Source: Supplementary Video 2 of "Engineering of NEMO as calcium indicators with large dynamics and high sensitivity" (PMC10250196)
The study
The authors engineer NEMO, a set of genetically encoded calcium indicators built on the green fluorescent protein mNeonGreen, and compare them with existing indicators such as GCaMP6 in cultured cells, neurons, mouse brain and plant leaves.

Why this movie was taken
It compares two indicators in HEK293 cells, a human cell line, given carbachol (CCh, 10 µM), which activates muscarinic acetylcholine receptors and is used to trigger calcium signals. Left: cells with GCaMP6m. Right: cells with NEMOf. Both are single-colour sensors whose fluorescence reports cytosolic calcium. Intensity is shown in false colour with a scale bar of 0 to 30000 (dark blue low, yellow to white high). A label at lower left names the condition: 'rest' in the first frame, 'EGTA' (a calcium chelator) in the last; the caption does not explain the EGTA step. The methods give one image every 1 or 2 s for such recordings; no clock or length scale is visible in the two frames checked, and many file frames are repeats.

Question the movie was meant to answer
How does the fluorescence of each indicator change over time when the cells are given carbachol, and how do the two sides compare?

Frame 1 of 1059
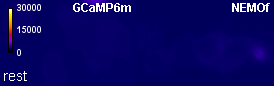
These HEK293 cells are at rest, holding cytosolic calcium low, typically near 100 nM, while pumps keep it concentrated in the endoplasmic reticulum (ER) and outside the cell. Each sensor couples a calcium-binding calmodulin module to a fluorescent protein, GFP-derived in GCaMP6m and mNeonGreen in NEMOf, so calcium binding changes the protein's shape and makes it brighten. Carbachol should engage muscarinic receptors, which in HEK293 cells act through Gq and phospholipase C to make IP3. IP3 opens ER channels and releases stored calcium, and the emptied ER can then trigger entry through STIM–Orai channels. EGTA would remove the outside calcium, so it could separate release from entry.

Both populations sit near the bottom of the shared scale, as expected when little sensor is calcium-bound. The GCaMP6m cells are barely distinguishable from background, apart from one brighter cell cut off at the upper edge. The NEMOf cells show faint outlines with dimmer centres, probably nuclei holding less sensor, and a brighter small spot beside them. These brighter places could reflect more sensor, a rounded or unhealthy cell, or raised calcium; one frame cannot tell. Because expression also sets brightness, each cell's rise over its own baseline will be the fairer comparison.

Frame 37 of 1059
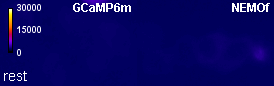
The cells stay at rest: neither population shows a calcium rise, and the label still reads "rest", so the receptors have presumably not yet met carbachol. A flat signal means calcium leaking into the cytosol is being matched by pumps returning it to the ER or out of the cell, with no spontaneous spike large enough to register on this scale. Many file frames are repeats, so this stretch may cover only a few real time points and could miss rare spontaneous activity.

The brighter GCaMP6m cell at the edge and the bright NEMOf spot both hold their level. That steadiness argues against a passing calcium transient in either, and fits higher sensor content, a rounded cell or a lasting calcium elevation, which still cannot be told apart. The stable signal gives each cell a usable baseline for judging its response.

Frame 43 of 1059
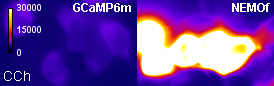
Carbachol has now reached the cells, and cytosolic calcium rises in both populations. The speed fits Gq–phospholipase C signalling, with IP3 probably opening ER channels; calcium entry could contribute, and this interval does not separate the two. The cells start at different times: one GCaMP6m cell brightens faintly just before the label changes to CCh, and others follow over the next few frames. Such staggering probably reflects differences in carbachol arrival, receptor number or IP3 threshold.

NEMOf cells go from near-dark to the top of the scale almost in one step, while GCaMP6m cells rise only slightly. Since both started dim, this supports a much larger fold increase for NEMOf, although saturation hides its true peak and expression may differ.

The probable nuclei in NEMOf cells stay dimmer, then brighten. Calcium may be diffusing in through nuclear pores, but clipping of the surrounding cytoplasm prevents measuring a true lag.

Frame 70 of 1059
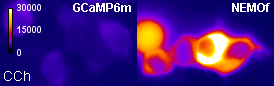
The cells are now clearing calcium from the cytosol although carbachol is still labelled as present. Less release, as ER stores run down or IP3 channels and receptors desensitise, probably lets pumps (SERCA into the ER, PMCA out of the cell) and mitochondria win.

NEMOf cells leave the top of the scale one by one. The faint, probably low-expressing neighbour at the edge falls almost to background first, most cluster cells decline gradually, and one keeps its cytoplasm clipped throughout. That cell may have more sensor, a larger release or sustained entry. GCaMP6m cells fade too: two lose about half of their rise, while two others keep roughly four fifths of theirs. The fall is therefore not peculiar to NEMOf, though the smaller sensor response makes its time course hard to read.

Nuclei reappear as dimmer ovals and fall along with the cytoplasm. As they were also dim at rest, this favours less nuclear sensor over separate nuclear calcium handling, and weakens the earlier suggestion of a diffusion delay.

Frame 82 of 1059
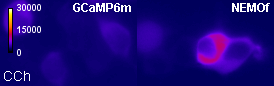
The NEMOf cells keep clearing cytosolic calcium with carbachol still labelled as present, so removal now clearly outpaces release and any entry. The weaker cells fade almost to background, and the large round cell drops from about two-thirds of the scale to a faint glow. The brightest cell finally leaves the clipped range and falls with the rest, which argues against strong sustained entry there and favours more sensor or a larger release. Its cytoplasm and its neighbour's still stand out, and the fall slows toward the end, as expected when pumps have less calcium to remove.

The GCaMP6m cells change far less, and two stay faintly visible. Their signal may persist because GCaMP6m lets go of calcium more slowly or binds it more tightly, but these are different cells with a small response, so differences in calcium or expression could explain it too. NEMOf's steep fall shows that its strong signal reverses readily.

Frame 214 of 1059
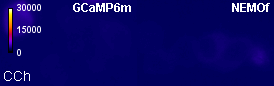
The NEMOf cells finish clearing cytosolic calcium by about frame 95 and return to their resting glow while carbachol is still labelled as present. They stay there, so removal balances leak, and any continuing entry is too small to register on this scale. Emptied stores, desensitised receptors or carbachol washout could each explain the quiet.

The GCaMP6m cells behave differently. The two still-visible cells brighten again to about three quarters of their first rise, a neighbour between them then joins, and all three are nearly at baseline by about frame 150. This fits a second, smaller calcium rise, perhaps renewed IP3-driven release or entry through STIM–Orai channels. It weakens my earlier suggestion that slow calcium unbinding from GCaMP6m explained the lingering signal. NEMOf cells show no matching rise, but separate cells can respond on different schedules, so this need not be a sensor difference.

The bright GCaMP6m cell at the edge fades and then joins the second rise briefly, so it is a responding cell that starts from a brighter baseline. The corner cell behind the scale bar recovers far more slowly than its neighbours and is still raised at the end.

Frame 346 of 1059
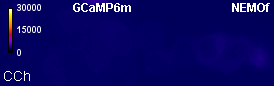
The last visibly active GCaMP6m cell, in the corner behind the scale bar, now clears its cytosolic calcium, and both populations are quiet although carbachol is still labelled as present. Its glow falls steadily and then levels off by about frame 270. It takes far longer than the other GCaMP6m cells, which cleared their second rise within about 40 file frames. Since the same sensor can fall faster than this, slow unbinding is not what limits this cell; calcium itself probably comes down slowly, with weak release or entry offsetting SERCA and PMCA.

The NEMOf cells hold their faint glow with dim nuclei, and neither side shows another rise. Stores may now be refilling, with SERCA taking up entering calcium before it builds up in the cytosol, or the receptors may be desensitised; a flat signal cannot tell. A very small oscillation in the dim GCaMP6m cells could also go unseen on this scale. The small NEMOf spot dims slightly, which could be bleaching or a change in cell shape or focus rather than calcium.

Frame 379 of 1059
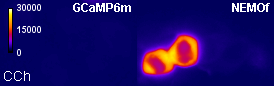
Individual NEMOf cells now fire fresh cytosolic calcium spikes, one after another. A round cell at the field's edge surges almost to the top of the scale, then clears to baseline in far fewer file frames than the first response took. A cell below it rises next, and its touching neighbour soon joins. A flattened cell above the chain glows faintly and fades, while the two cells farther along the chain stay quiet.

This staggered firing fits IP3-driven oscillations: calcium first promotes, then inhibits, IP3-channel opening, and SERCA refills the ER between spikes. It weakens emptied stores, desensitised receptors and washout as explanations for the earlier quiet, at least in these cells. The touching pair could be linked through gap junctions, or simply coincide.

Cells almost invisible at rest become this bright, so resting glow is a poor guide to sensor content. GCaMP6m cells show no rise, though small ones could be missed.

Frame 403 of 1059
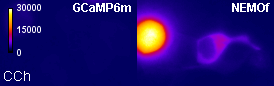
The NEMOf cells continue to spike in turn. The touching pair clears cytosolic calcium almost in step and is close to baseline when the round cell at the field's edge surges again. Its second spike strengthens the case for repetitive IP3-driven release, with SERCA having refilled the ER enough to fire again. The pair's shared fall fits gap-junction coupling, but similar pumping after near-simultaneous starts would look the same.

A flattened cell beyond the pair then responds, its thin process brightening before its body and the adjoining cytoplasm becoming the brightest part. This suggests a calcium wave starting in the process and spreading inward. A thin process has much membrane per volume, so IP3 or entering calcium could build up there sooner. Its nucleus stays dimmer.

GCaMP6m cells remain quiet, except that the corner cell behind the scale bar shows a trace of glow at the end, possibly a new rise.

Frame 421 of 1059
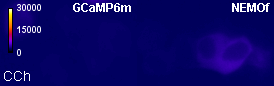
The NEMOf cells keep passing through separate calcium spikes. The round cell at the edge clears its second surge and is almost at baseline within about nine file frames, so removal quickly overtakes release once its IP3 channels close. The cell with the thin process peaks later: calcium fills the cytoplasm beside the process, then the far rim around the dim nucleus, while the process itself is already fading. That order strengthens the case for an inward wave, probably relayed by calcium-triggered opening of neighbouring IP3 channels.

As this cell declines, its touching neighbour glows weakly around its own nucleus and remains slightly raised, while the flattened cell above brightens and fades, probably its second response. IP3 or calcium passing through gap junctions could link them, but independent oscillators could fire in the same sequence.

The GCaMP6m corner cell does rise again, quickly, then fades more gradually. Renewed calcium signalling therefore occurs on both sides, though most GCaMP6m cells show nothing on this scale.

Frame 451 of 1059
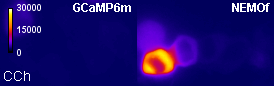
The NEMOf cells release calcium again after a brief quiet in which the last raised neighbour clears. The round cell at the field's edge surges a third time, from near-invisible to close to the top of the scale, holds briefly, then falls to a weak glow. Such repeated full-sized spikes fit an IP3-driven oscillator whose ER store SERCA keeps refilling.

As it clears, the cell below rises with its touching neighbour, repeating the order of the first round. The pair had not visibly followed the second surge, so any link is unreliable; they may still have been recovering from their own spike. The neighbour is brightest in the cytoplasm facing its active partner, which supports IP3 or calcium crossing gap junctions, although glare and thicker cytoplasm there could add to it. A flattened cell at the opposite edge spikes briefly, independently of this group.

The GCaMP6m corner cell also rises again and begins to fade, so it too oscillates, with a smaller signal.

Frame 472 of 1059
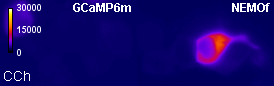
The NEMOf cells pass through another spike sequence. The touching neighbour completes its rise a moment after its partner, and both then clear cytosolic calcium to near baseline, the earlier starter slightly ahead. Their contact region stays bright during the fall, so thicker, sensor-rich cytoplasm probably explains much of that brightness, which weakens my earlier use of it as evidence for gap-junction transfer.

As the pair fades, the flattened cell above glows briefly. The cell with the thin process then rises steeply, again most strongly in the cytoplasm beside the process and less around the dim nucleus. This time the process does not lead: the cytoplasm at its base rises first, and the process brightens with or after it. Release can therefore start in the cell body, and the earlier process-first spread was not a fixed route. The base of the process may still favour release, perhaps with dense ER and IP3 channels, although thickness may contribute. This cell borders the pair's second cell, which is nearly dark by then. The staggered order fits IP3 passing between cells, with just-fired cells refractory, or independent oscillators.

The GCaMP6m corner cell dims, then modestly brightens again, consistent with continued oscillation.

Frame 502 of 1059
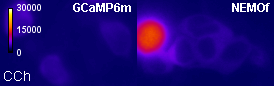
The NEMOf cells continue oscillating, and calcium now rises in the neighbour of the thin-process cell just after that cell peaks. The two then fall almost together. This repeats the earlier order with a stronger neighbour response, modestly favouring gap-junction passage of IP3 or calcium, though independent oscillators remain possible. A cell at the far edge spikes briefly and alone as they fade.

Meanwhile, the round cell fires a fourth time, nearly to the top of the scale, and clears to near baseline. It then shows a weak rise before surging again, this time to only about half of the scale. Its spikes have also come slightly closer together each time, so the lower surge could mean an ER with less time to refill. The touching pair and the flattened cell above glow faintly alongside it.

Two long-quiet GCaMP6m cells also brighten gradually, while the corner cell keeps oscillating with troughs that climb higher each time. Faster firing therefore appears on both sides.

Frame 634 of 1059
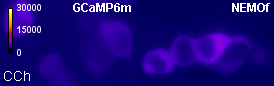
The NEMOf cells exchange tall, separated calcium spikes for faster, smaller ones. The touching pair first fires its largest spike since the first response, one cell clipping, and the thin-process cell and its neighbour peak about six file frames later. The pair then repeats roughly every 30 file frames, mostly in step, with peaks shrinking to about a third of the scale. The thin-process cell stops returning to baseline and stays near a quarter of the scale with small peaks on top. The round cell fires no further full spike: it drops from about half the scale to a weakly raised level and reaches baseline near frame 610.

The flattened cell and the far-edge cell keep spiking weakly on their own rhythms, so a single relay cannot drive the group; weakly coupled or independent IP3 oscillators fit better. Shorter intervals with smaller peaks suggest that the ER refills less between releases. Other HEK293 cells given 10 µM carbachol also show oscillations on a raised baseline, though those lacked STIM1 and STIM2 (PMC12341962).

The GCaMP6m corner cell does much the same, with peaks about 18 file frames apart until rising troughs merge into a plateau. Its peaks hardly change, so its sensor may be near its ceiling. Two others settle on plateaus, while a dim neighbour fires separate spikes about every 35 file frames.

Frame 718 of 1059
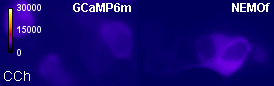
The NEMOf cells keep oscillating, but the touching pair loses its shared rhythm and then falls silent. Both members first rise together to about a third of the scale and drop back. The first then rises alone, the second follows as the first nears baseline, and the first fires once more after the second has cleared, before both go dark. That alternation argues against strong gap-junction locking of the pair and favours weakly coupled or independent IP3-driven oscillators. Their silence could mean too little IP3, a poorly refilled ER or desensitised receptors.

The thin-process cell holds a plateau near a fifth of the scale with only small ripples, then fades toward the end. Its neighbour spikes once while that plateau is flat and rises again as it fades, so the neighbour is not simply following its spikes. The far-edge and flattened cells each glow faintly twice, on their own schedules.

The three longest-visible GCaMP6m cells stay almost flat, perhaps because calcium entry sustains them. Their dim neighbour instead spikes again and is rising as the interval ends, so a plateau is not imposed by the sensor alone.

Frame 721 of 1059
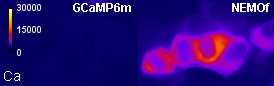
With the label changing from CCh to Ca, presumably added external calcium, several NEMOf cells raise cytosolic calcium together instead of taking turns. The touching pair, which had just gone silent, jumps to roughly a third of the scale. The thin-process cell rises most, to about half, while its neighbour, already in a spike before the switch, changes least. The far-edge cell brightens too. This shared rise fits entry from outside, probably through STIM–Orai channels opened by store depletion, although renewed IP3-driven release or an unlabelled treatment could contribute. The nuclei stay dimmer.

The GCaMP6m cells lose their glow in the same step. That is not what added calcium should do, and neither pumping nor sensor unbinding would normally erase it so abruptly. A gap in the recording, or carbachol washout during one, is likelier, so the true rise speed on the NEMOf side cannot be read. If external calcium was low before this, my suggestion that entry sustained the GCaMP6m plateau becomes less likely.

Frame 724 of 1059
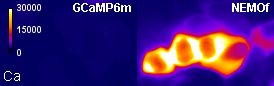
The NEMOf cells keep filling with calcium. The touching pair and the thin-process cell climb to near the top of the scale, where parts of their cytoplasm clip, and the thin-process cell's neighbour reaches somewhat more than half. Their dimmer, on-scale nuclei rise in parallel, with no wave passing along the chain. This graded rise contrasts with the staggered spikes under carbachol and strengthens the case for entry from outside. Probably STIM–Orai channels, held open by depleted stores, admit calcium faster than SERCA and PMCA remove it. IP3-driven release could still add to it. Because the rise continues after the possible recording gap, it was not produced by that gap alone.

Entry is not equal everywhere. The far-edge cell rose early and is already slowing at about a quarter of the scale. The round cell, which fired some of the tallest carbachol spikes, barely brightens. A strong release response therefore does not predict strong entry, perhaps because its stores are fuller or it has fewer STIM–Orai channels.

The GCaMP6m cells show at most a trace of brightening. Their entry may lag or be small, their sensor signal may be too weak for this scale, or solution may have reached the two separately recorded fields at different times.

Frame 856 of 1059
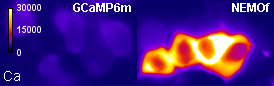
The NEMOf cells reach the peak of their calcium entry early in this interval, then slowly bring cytosolic calcium down. The cytoplasm clips widely in the chain cells, but the dimmer nuclei stay on scale: they brighten to a peak near frame 745, then decline steadily. The two cells at one end of the chain leave the clipped range most clearly, while an interior cell stays clipped in part. The far-edge cell returns most of the way to rest much sooner. The round cell rises late and reaches only about a quarter of the scale, far below its own carbachol spikes, before fading. Such unequal, falling signals argue against a strong ionophore simply equalising calcium. They fit store-operated entry weakening as refilled ER releases STIM from Orai, as calcium inactivates Orai, or as PMCA speeds up. In the paper's recording with ionomycin and thapsigargin, another NEMO sensor showed no such decline after calcium was added.

The GCaMP6m cells do respond, rising modestly, so their earlier near-darkness was partly a lag. Most then hold a nearly flat plateau, near the height of their first carbachol rise, and a sensor near its ceiling could hide a fall that NEMOf reports. The edge cell, however, peaks and declines clearly; different cells cannot settle this.

A small spot at the end of a faint thread from the chain's tip stays raised, probably a swelling on a thin process.

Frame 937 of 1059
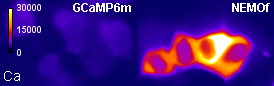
The NEMOf chain keeps lowering cytosolic calcium, slowly and without spikes, so removal exceeds entry only slightly. The two cells at one end fall furthest, their cytoplasm dropping from near the top of the scale to roughly half. The interior cell's cytoplasm still clips, but its dimmer nucleus declines, showing that this cell is clearing calcium too. The spot on the thread also fades, which fits a process following the same cytosolic fall. In contrast to the quick recovery after carbachol spikes, this drawn-out decay suggests that weakening entry, probably through STIM–Orai channels, still feeds calcium in against SERCA and PMCA. Bleaching could contribute a little.

The brightest patches, where the end cells meet and in the outermost cell's corner, stay brightest as they dim, suggesting thicker, sensor-rich cytoplasm rather than local entry sites.

The GCaMP6m cells now fade slightly, so their plateau was not fully steady. The smaller signal change still leaves calcium differences and sensor differences inseparable.

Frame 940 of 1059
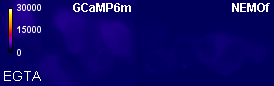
The cells lose most of their calcium signal as the label changes to EGTA, which binds external calcium and stops entry while pumps empty the cytosol. This supports my view that entry was sustaining the raised level. NEMOf cells barely change until the switch, then drop from the upper scale to their resting level in one step, clipped cytoplasm, nuclei and thread spot included. Faint outlines and dim nuclei remain in place, so the cells have not detached. So complete a collapse probably spans a recording gap, and its speed measures neither pumping nor NEMOf unbinding.

The interior cytoplasm that clipped longest is still the most visible, supporting thicker or sensor-rich cytoplasm there. GCaMP6m cells also drop, but they keep a little over a third of their rise. Tighter calcium binding, slower unbinding, slower clearance in these cells or a different gap length in the two separate recordings could each leave that remainder. If an unlabelled ionophore was present, it could have carried calcium both ways, so STIM–Orai channels remain unproven, although the unequal cell responses before this fit an ionophore less well.

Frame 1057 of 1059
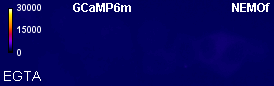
The GCaMP6m cells now finish clearing cytosolic calcium, with EGTA keeping external calcium from replacing what the pumps remove. Their remaining glow declines smoothly, fastest at first, and is almost lost in the background within about 40 file frames. The NEMOf cells were already at their floor and barely change: faint cytoplasm and dim nuclei persist, with no new spikes. The spot beside the chain is now much dimmer than it was at rest.

The GCaMP6m cells fall along similar courses, which suits a shared cause such as the solution change or the sensor. If GCaMP6m binds calcium more tightly, it could still report a low residual level that no longer excites NEMOf. Slower unbinding might contribute, but different cells, possibly clearing at different rates, cannot settle this. Full reversal on both sides argues that the preceding plateau was a real calcium signal sustained by outside calcium.

At the end the NEMOf cells are slightly the more visible, as they were at rest. NEMOf's advantage here therefore lies mainly in how bright it becomes with calcium, with expression still uncontrolled.

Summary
HEK293 cells hold cytosolic calcium low with pumps. Carbachol probably acts through muscarinic receptors, Gq and IP3 to release ER calcium, which the sensors report on binding it. The movie has no clock, so times are file frames, some of them repeats.

Both populations were quiet until carbachol, around frame 41. The first rise drove NEMOf cells to the top of the scale and GCaMP6m cells only slightly up. NEMOf cells were back at baseline by about 95; several GCaMP6m cells showed a second, smaller rise near 118, and one recovered slowly until about 270. From about 353, NEMOf cells fired tall, staggered spikes that fit IP3-driven oscillations with ER refilling. After a last clipped spike near 505, the touching pair's spikes became faster and smaller, one cell settled on a raised level and the round cell fell silent. GCaMP6m cells also oscillated: the corner cell's accelerating peaks merged into a plateau, and a dim neighbour spiked about every 35 frames.

At the Ca label (721), NEMOf chain cells rose together, peaked near 745, then declined slowly; other cells rose less, and GCaMP6m cells rose later and modestly. EGTA (about 940) collapsed the signal, and GCaMP6m finished falling by about 980. Sustained calcium therefore depended on outside calcium, probably through STIM–Orai channels; an unlabelled ionophore is less likely but not excluded.

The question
The movie answers this largely. Both indicators brighten with carbachol, fall, oscillate and respond reversibly to Ca and EGTA. The difference is size: most GCaMP6m cells rise by about 2,000–2,500 scale units at first, while NEMOf cells, equally near the floor at rest, rise by more than 28,000 and clip (frames 41–61). That is over ten times more raw signal, and clearly supports a larger fold change. A review by NEMO's developers gives dynamic ranges above 100 for NEMO sensors, with a parent protein nearly three times brighter than EGFP (PMC10551778). NEMOf also keeps graded spike heights that shrink over time (505–700), whereas the GCaMP6m corner cell's peaks stay almost equal, as if near a ceiling.

Exact fold change and kinetics stay unmeasured: NEMOf clips, baselines sit at the scale's floor, recording gaps are likely at the label changes, and different cells with uncontrolled expression are compared in one field each.

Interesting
First, touching NEMOf cells often fired in sequence or in step, but the pair later alternated (669–693), while the flattened and far-edge cells kept their own rhythms. Ordinary HEK293 pairs are coupled through Cx43 and Cx45 (PMC11346430), so weak coupling of independent oscillators is plausible; I am moderately sure. Repeating this in Cx43/Cx45 double-knockout cells, or uncaging IP3 in one cell, would test it. Carbenoxolone would not, because it can block IP3-evoked release itself (PMC9328419).

Second, the thin-process cell brightened first in its process on one spike (399–403), but first in the cytoplasm at the process's base on the next (469–473). Start sites may therefore shift between spikes. I am fairly sure of both orders, less sure of the cause, because thickness affects brightness. Faster imaging with a volume marker and ER label would help.

Third, strong release did not predict strong entry. The round cell fired four of the tallest spikes (357–479) yet reached only a quarter of the scale on added calcium, late (about 760), while the just-silent pair clipped. Its stores may have been fuller, or its STIM–Orai entry weaker. I am fairly sure of the contrast, not of the reason. Orai blockers or STIM1/2 knockout, with an ER calcium sensor in the same cells, would test it.

